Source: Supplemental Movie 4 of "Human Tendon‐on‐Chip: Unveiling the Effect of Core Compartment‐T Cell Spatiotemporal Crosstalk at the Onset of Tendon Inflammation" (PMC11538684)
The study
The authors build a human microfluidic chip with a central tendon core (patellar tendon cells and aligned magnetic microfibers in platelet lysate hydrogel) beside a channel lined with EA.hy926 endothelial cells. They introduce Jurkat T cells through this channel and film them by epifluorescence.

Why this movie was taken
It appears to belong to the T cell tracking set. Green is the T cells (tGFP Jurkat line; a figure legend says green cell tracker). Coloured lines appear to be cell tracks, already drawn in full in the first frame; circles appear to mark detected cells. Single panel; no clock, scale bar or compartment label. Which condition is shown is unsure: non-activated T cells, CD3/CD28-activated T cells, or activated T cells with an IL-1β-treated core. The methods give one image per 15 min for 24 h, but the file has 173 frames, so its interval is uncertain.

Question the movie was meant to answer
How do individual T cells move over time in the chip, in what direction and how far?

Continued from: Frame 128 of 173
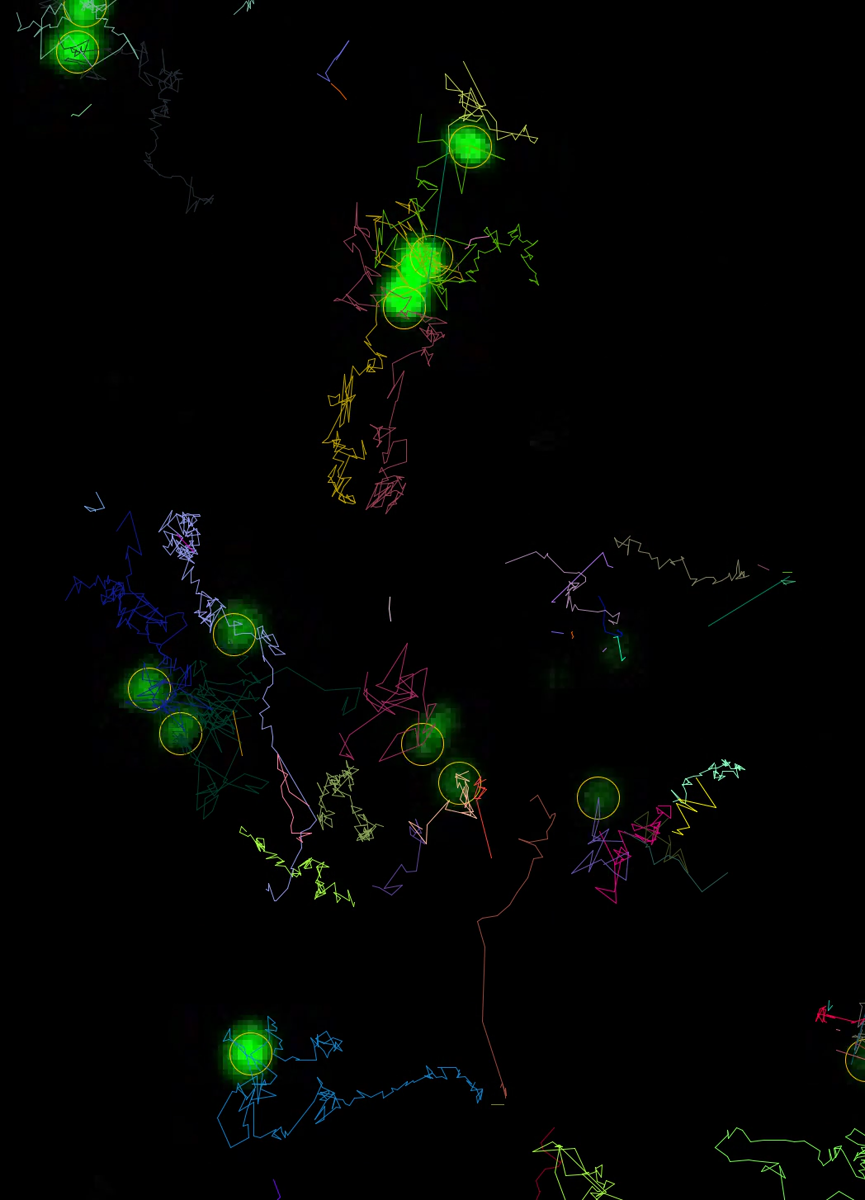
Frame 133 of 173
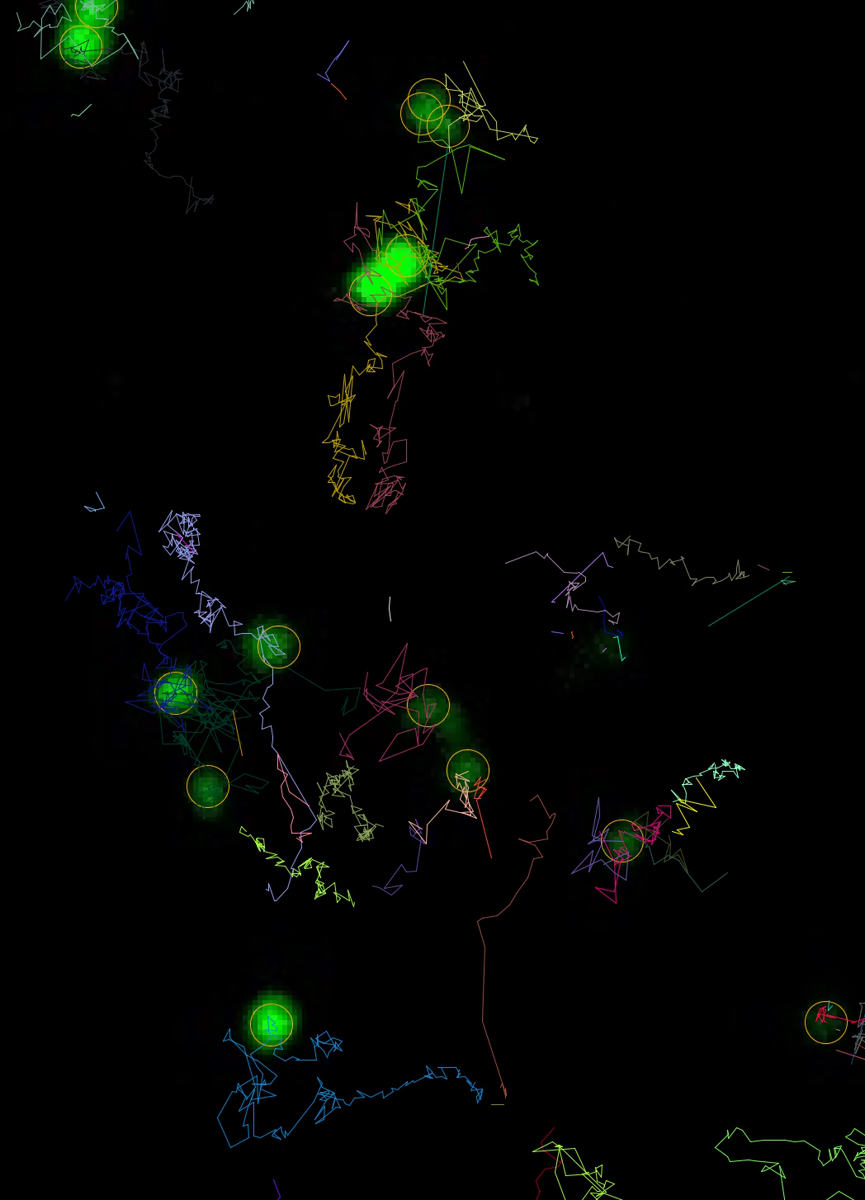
The T cells keep testing contacts, and the joined pair's bond still outlasts the others. The doublet moves sideways by about two-thirds of a cell width while its axis tilts from steep to diagonal, so both partners shift with little change in spacing. The single cell above drops about a body width toward it in one step, dims, then withdraws farther away than it started. Its signal ends diffuse with three overlapping detections, more likely blur or defocus of a moving cell than a division.

In the left-hand group, the middle and lower cells part again as the lower one moves over a body width away, much of it in one step. The dim cell with the two-part smear compacts, smears, compacts and smears again while retreating from its former neighbour. This reversibility fits blur or overlap better than division.

The upper-left contact persists. The bright lower cell continues its climb, whereas the dim cell at right moves bottomward through detection gaps, and a right-edge cell re-enters late. There is still no shared heading.

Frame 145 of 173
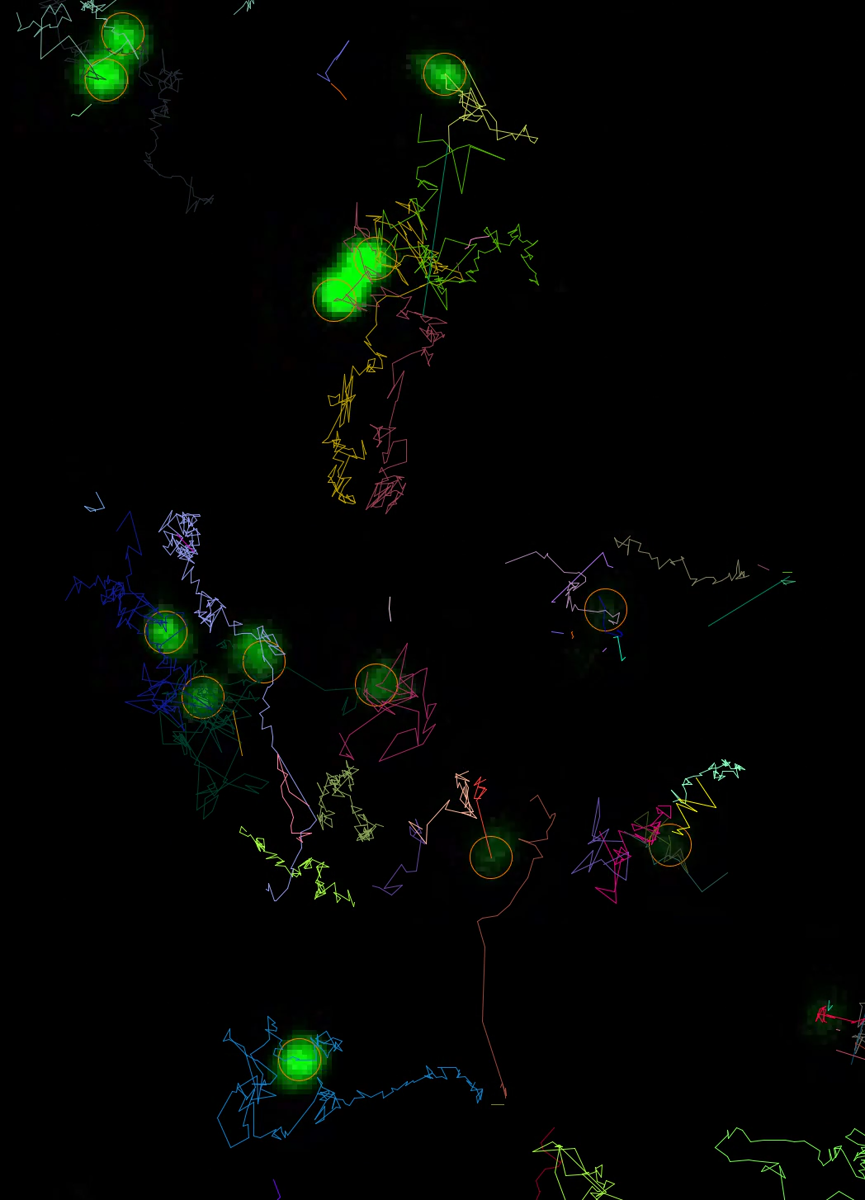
A second T cell pair now behaves like a bonded unit: the upper-left cell and its edge neighbour first lean apart in angle without separating, then travel inward together by almost a body width, mostly late. This persistence strengthens the case for adhesion over proximity. The original doublet flattens, steepens, then shifts sideways, ending about three-quarters of a cell width away, its spacing little changed.

The diffuse single cell above promptly compacts into one body, pauses and then moves upward, supporting blur or defocus rather than division.

In the left-hand group, the middle cell climbs over a body width in small steps, whereas the lower one stalls, then rises about two, mostly in one burst. Their shared direction but different timing could reflect independent polarity or a local cue. The bright lower cell reverses its climb, and the two formerly side-by-side dim cells make late jumps in different directions. Motility therefore remains intermittent, without a field-wide heading.

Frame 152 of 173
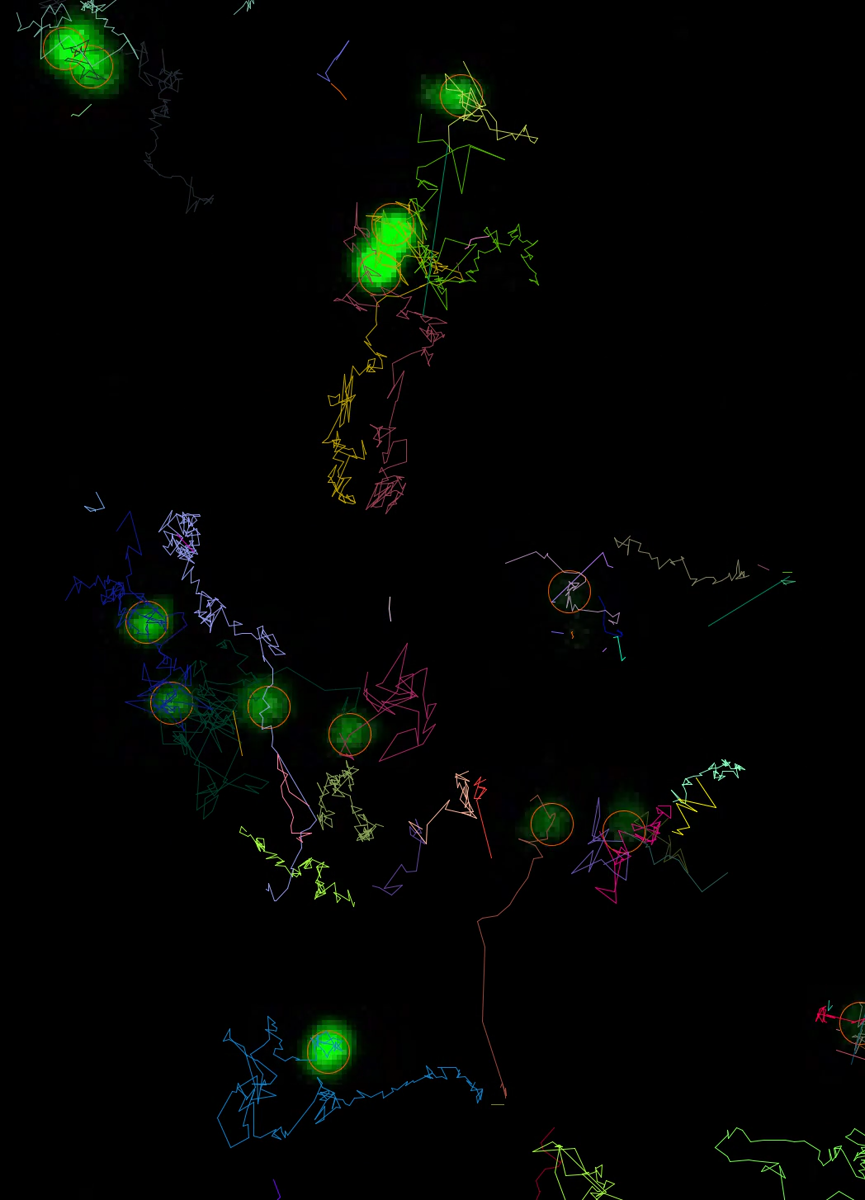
The upper-left T cells behave even more like a bonded unit, now hinging as the original doublet does. Their axis swings progressively from steep, through level, to the opposite lean, a turn of over 90°, and their signals end more overlapped. The contact may be tightening, or one cell may be riding partly over the other; this flat projection cannot tell. Unequal traction across a durable junction remains the likeliest driver.

The original doublet moves about one cell width, with an early step that turns it nearly upright and a late sideways shift, its bond intact.

Single cells still burst and pause. One dim cell right of the left-hand group jumps more than one and a half body widths and then nearly stalls, while its farther neighbour comes closer through a detection gap without touching. In the left-hand group, two cells converge briefly and part, whereas the right-hand member descends about a body width in small steps, fitting steadier polarity. Courses still diverge, so no tendon-directed cue is evident.

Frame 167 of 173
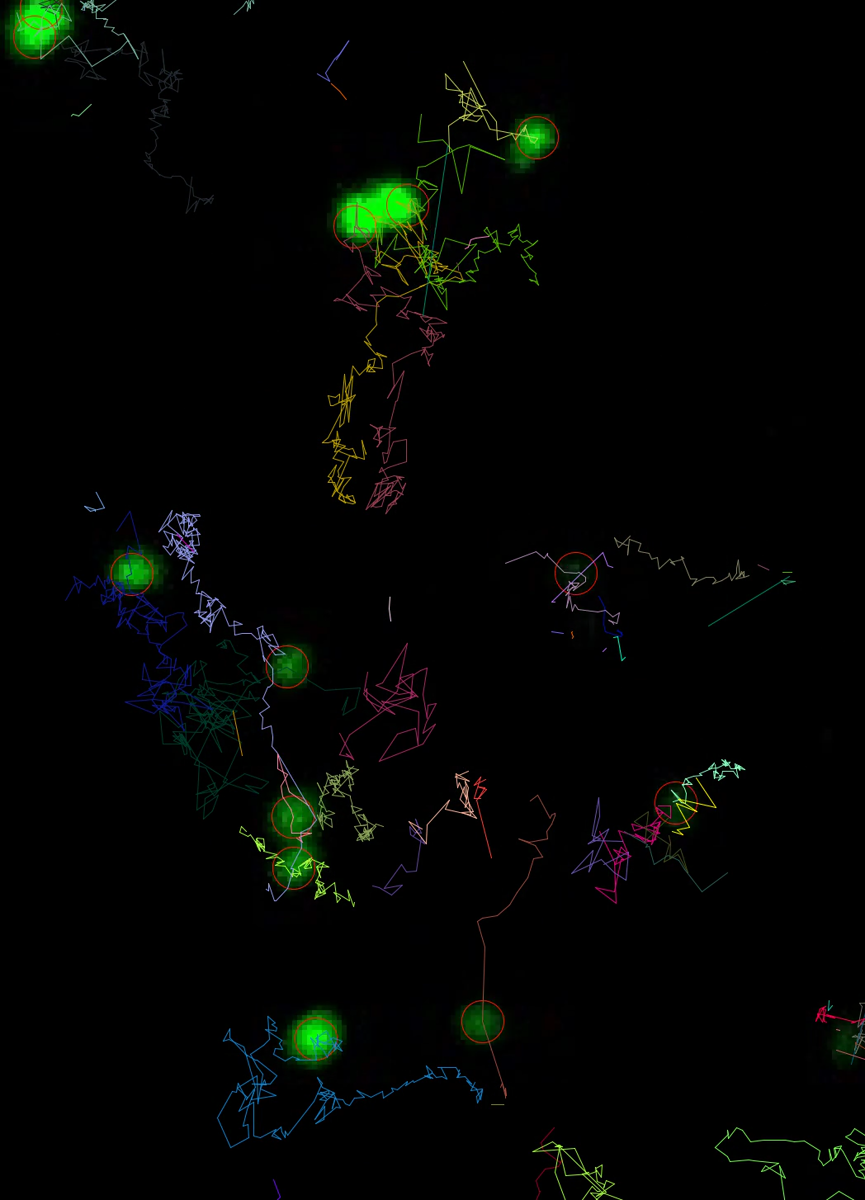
The T cells' strongest sign of durable polarity now comes from a dim cell right of the left-hand group. It creeps bottomward at first, then accelerates to cover nearly five body widths with little backtracking, about a third of that in the last step. Sustained actin-driven crawling probably explains the earlier steps, but slip or brief detachment could produce the final one.

The right-hand member of the left-hand group keeps descending, by about two and a half body widths in small, steady steps. The nearer dim cell to its right, which had mostly jittered, moves in to meet it and, if correctly linked, jumps to its lower side and travels down with it. Their signals are mostly bridged but come apart briefly twice. A third cell dips in to touch them, then withdraws and jumps away. This may be new, weak adhesion or a shared local cue; overlap leaves identities uncertain.

The original doublet quickly swings from steep to nearly level, then rises by under a cell width, still bonded, while the single cell above it moves about two body widths sideways. The upper-left pair straightens and slips partly beyond the edge before re-entering, its signals still merged. The bright lower cell hardly moves, so bottomward travel is not field-wide.

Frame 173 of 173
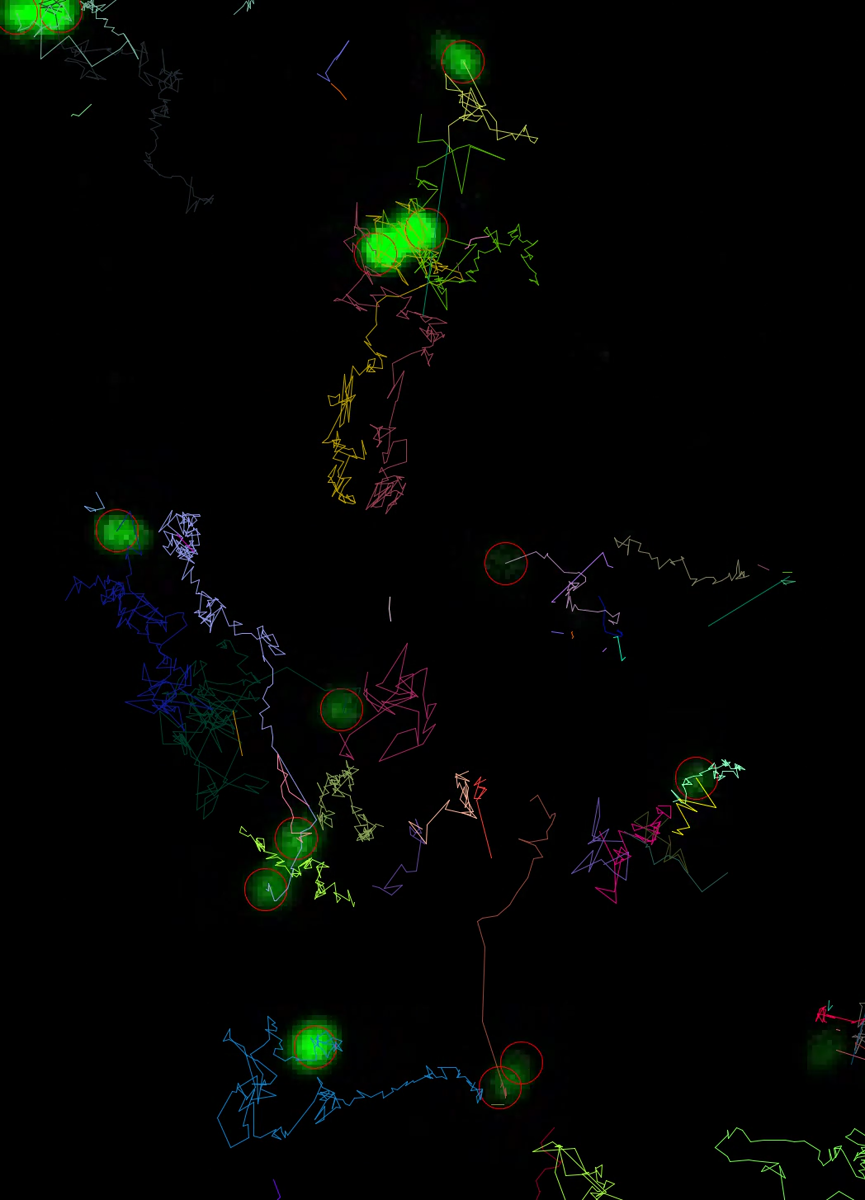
The T cells finish as they began, alternating short bursts with pauses and sharing no heading. The long runner right of the left-hand group jumps almost two body widths at once, then stalls. Its dim signal finally broadens into two detections, so blur or an overlapping cell is likelier than division. Its polarity, if crawling drove the run, has probably collapsed.

The doublet flattens, steepens and relaxes, its centre moving about three-quarters of a cell width with the bond intact. Its net journey is about five cell widths, so small, unevenly driven shifts can accumulate. The two cells that descended together in the left-hand group come apart for a couple of frames, then touch again as their axis tilts, so their contact is looser than the doublet's. The third cell retreats and then jitters. The upper-left pair spreads along the edge, again resolving as two cells.

The single cell above the doublet wavers, then departs, while the bright lower cell hardly moves. Without a labelled core, these movements show individual motility and a few lasting cell–cell contacts, but cannot show recruitment toward tendon.

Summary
T cells generally move by actin-driven protrusion and rear contraction, pausing and repolarising between runs. Here the labelled Jurkat cells fit that pattern, although actin, endothelium and tendon core are unseen. This movie has no clock; companion whole-channel movies are titled 5 min per frame, and at that interval 173 frames would span about 14 h.

Early on (1–19), cells mostly jitter, and one bright body resolves into two joined cells by frame 7. Faint, blurred signals largely vanish by about frame 35 while bright cells remain. Short runs then emerge (28–54), end and change direction (65–91): the bright lower cell travels about five body widths by frame 91, then turns back. Contacts form and break in the left-hand group (88–133), while a second pair at the upper left persists from about 120 to the end. Late on (152–173), a dim cell makes the longest rapid run, and the right-hand member of the left-hand group descends with a companion that touches, parts and touches again. The original pair stays bonded throughout, pivoting repeatedly yet relocating about five cell widths. Movements of different cells are uncorrelated, which argues against uniform flow or stage drift. No division is demonstrated.

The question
The movie answers it partly. Individual cells move intermittently and reverse often: for five cells and the original pair, frame-to-frame path is roughly 3 to 20 times the net distance, partly inflated by localisation jitter. Squared displacement grows about as in a random walk with mild persistence (exponent 1.0–1.4 over 4–32 frames). Comparing frames 1 and 173, the bright lower cell ends about three to four body widths from its start. The original pair, the single cell above it and the upper-left cell each end about five away, toward the same edge, whereas the upper member of the left-hand group goes farthest of the continuously followed cells, about seven and a half body widths the opposite way. There is no field-wide direction. If the interval is 5 min, the typical step, about a sixth of a body width, means well under 1 µm/min, far slower than human T cells in ICAM-1-coated microchannels, most of which exceed 7 µm/min (PMC5747518); sparse sampling hides some movement. No scale bar allows an exact speed. Fragmented tracks, overlaps and edge losses limit dim cells. Companion movies 1–3 run from non-activated T cells, to activated ones, to activated ones with an IL-1β-treated core; if the tracking set follows that order this is the non-activated condition, but it is not labelled. Recruitment toward tendon and any effect of activation or IL-1β remain unanswered.

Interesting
1. The original pair stays bonded from frame 7 to 173, whereas several other contacts dissolve. It could be strong homotypic adhesion (LFA-1–ICAM-1 holds activated T cells in aggregates in tumours, PMC6143661) or an unfinished division. Durability is clear; mechanism is not. Block LFA-1 or ICAM-1, and add chromatin and midbody labels.

2. That pair hinges strongly (65, 106, 113) yet travels as far as some single cells. Unequal traction at a pivoting junction could still add up to net transport, though passive displacement is possible. I am confident of the movement, not its cause. Image F-actin faster in 3D, and compare pairs with singles under actin inhibition.

3. Cells differ in persistence more than they share a heading: the upper left-hand cell makes the longest net journey in small steady steps, while a neighbour wanders and ends about two body widths from its start. Intrinsic polarity, local substrate or calcium-triggered pausing, known in human T cells (PMC5747518), could explain this; confidence in the cause is low. Label endothelium and core, add a calcium reporter, map many fields, and repeat with a core-free chip.

